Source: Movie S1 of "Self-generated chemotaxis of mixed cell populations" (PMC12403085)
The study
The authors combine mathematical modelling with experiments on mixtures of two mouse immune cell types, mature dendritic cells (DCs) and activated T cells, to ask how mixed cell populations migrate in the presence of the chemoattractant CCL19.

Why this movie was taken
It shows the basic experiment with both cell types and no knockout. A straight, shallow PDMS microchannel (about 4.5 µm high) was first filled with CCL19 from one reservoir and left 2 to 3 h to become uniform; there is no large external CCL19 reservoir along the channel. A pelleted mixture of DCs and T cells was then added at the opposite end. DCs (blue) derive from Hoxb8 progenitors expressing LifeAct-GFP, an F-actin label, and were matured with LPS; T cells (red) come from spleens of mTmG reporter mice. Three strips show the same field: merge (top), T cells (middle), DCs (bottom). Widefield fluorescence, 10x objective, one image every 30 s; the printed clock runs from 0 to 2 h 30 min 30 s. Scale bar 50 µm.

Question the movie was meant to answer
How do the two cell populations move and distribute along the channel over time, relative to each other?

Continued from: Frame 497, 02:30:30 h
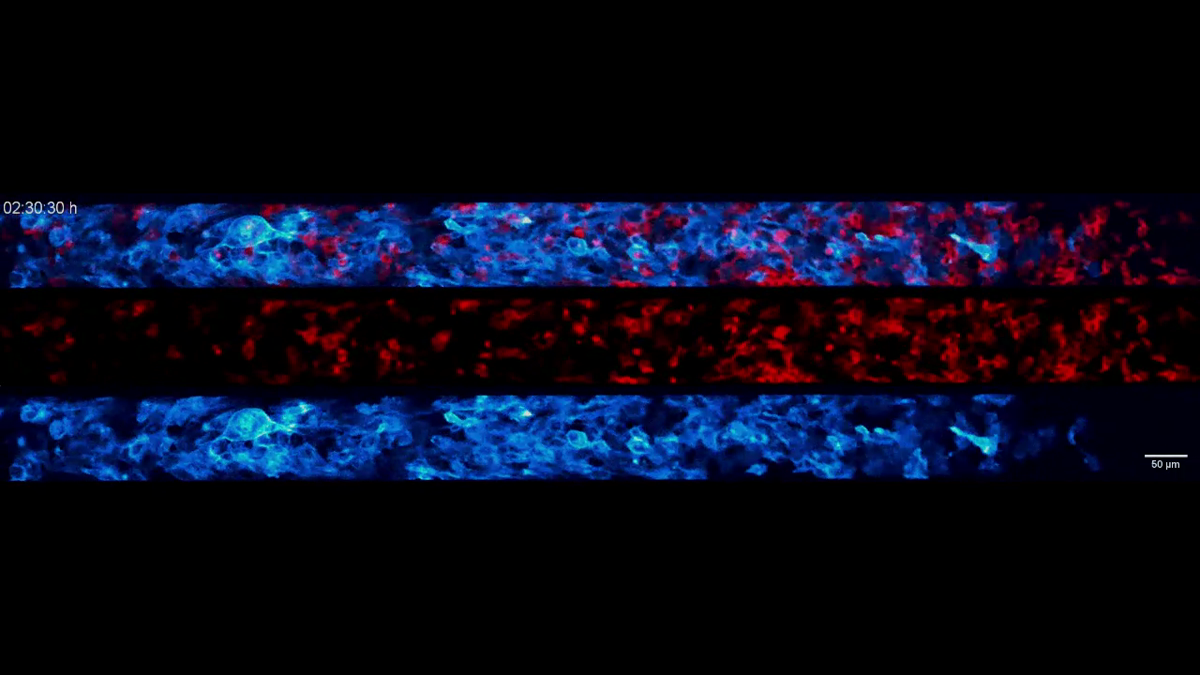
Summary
DCs and T cells share a confined channel of initially uniform CCL19. Earlier work showed that mature DCs internalise CCL19 with CCR7, making a gradient they climb; CCL19 is not imaged here. The dense DC mass starts at the loading end, with T cells mixed in and already scattered ahead. The DC edge advances roughly 750 µm in 2.5 h, about 5 µm/min on average, in runs and pauses (stalls near 00:38-00:48, 01:22 and 01:36). DCs throughout the mass keep crawling forward at about 3-5 µm/min, so they form a lengthening, continuous column. T cells thin out at the loading end by 00:19 and stay densest around the front DCs, with a changing vanguard ahead. That vanguard moves both ways: T-cell groups run out, dissolve within minutes, and some return to the DC edge (00:22-00:32, about 00:55-01:01, about 01:26-01:30). A DC scout outruns the cohort from about 02:00, then slows and stalls by 02:21:30 as followers close in. Immobile rounded T cells passed by neighbours show that active crawling, not bulk flow, dominates.

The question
The movie answers how the cells distribute clearly, and why only partly. DCs advance as a continuous column, while T cells move loosely with its front: densest among the leading DCs and for some 200-300 µm behind the edge, sparse toward the loading end, with scattered cells up to several hundred micrometres ahead. Compare 00:00:00 with 01:13:30, 01:42:30, 02:11:00 and 02:30:30. Some T cells lead from the start, so their lead was not wholly created during the movie. Behind the DC edge, about 60% of T-cell steps go forward and under 15% back; within 200 µm ahead, 47% go forward and 28% back, and cells move faster. T cells are thus biased forward where DCs could have made a gradient and roam more freely beyond it. Their returns argue against crowding as the main driver.

The paper's companion movies support this. CCR7-knockout T cells mixed with DCs fall behind: after 72 min only about 2% lie ahead of the DC edge and two thirds lie over 400 µm behind it, against about a third ahead and a quarter far behind here. T cells alone in CCL19 gradually fill the channel without forming a travelling band. DC density and loading differ between movies. A shared, DC-shaped CCL19 gradient therefore fits best, but CCR7 also raises speed: human T cells in a CCL19 gradient show a biased random walk that is largely chemokinetic (PMC8033042). T-cell uptake is not excluded. CCL19 imaging and CCR7-deficient DCs would separate these.

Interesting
1. DC scouts often stall, and two crawl back to the front, one of them by about 115 µm (by 00:35:30). Guidance may be weak ahead of the main CCL19 sink, but the scout that ran from about 02:00 to 02:16 is a counterexample. Confidence is moderate for the pattern, low for the cause. Test: track many scouts against fluorescent CCL19, with CCR7-deficient DCs as controls.

2. T cells pack DC-poor pockets behind the leading DCs (00:54:30-01:13:30, 01:42:30). Competition for floor space could shape mixing and intermittently slow DCs. Confidence is high for the packing, low for obstruction. Test: vary T-cell density and channel height, and relate local packing to DC speed.

3. T cells differ in motility: a file near the loading end moves at about 20 µm/min (02:16:00), while large rounded cells hardly move for minutes. They could differ in activation, division, adhesion or viability, or be wedged. Confidence is high for the difference, low for the cause. Test: image with viability, cell-cycle and CCR7 markers.

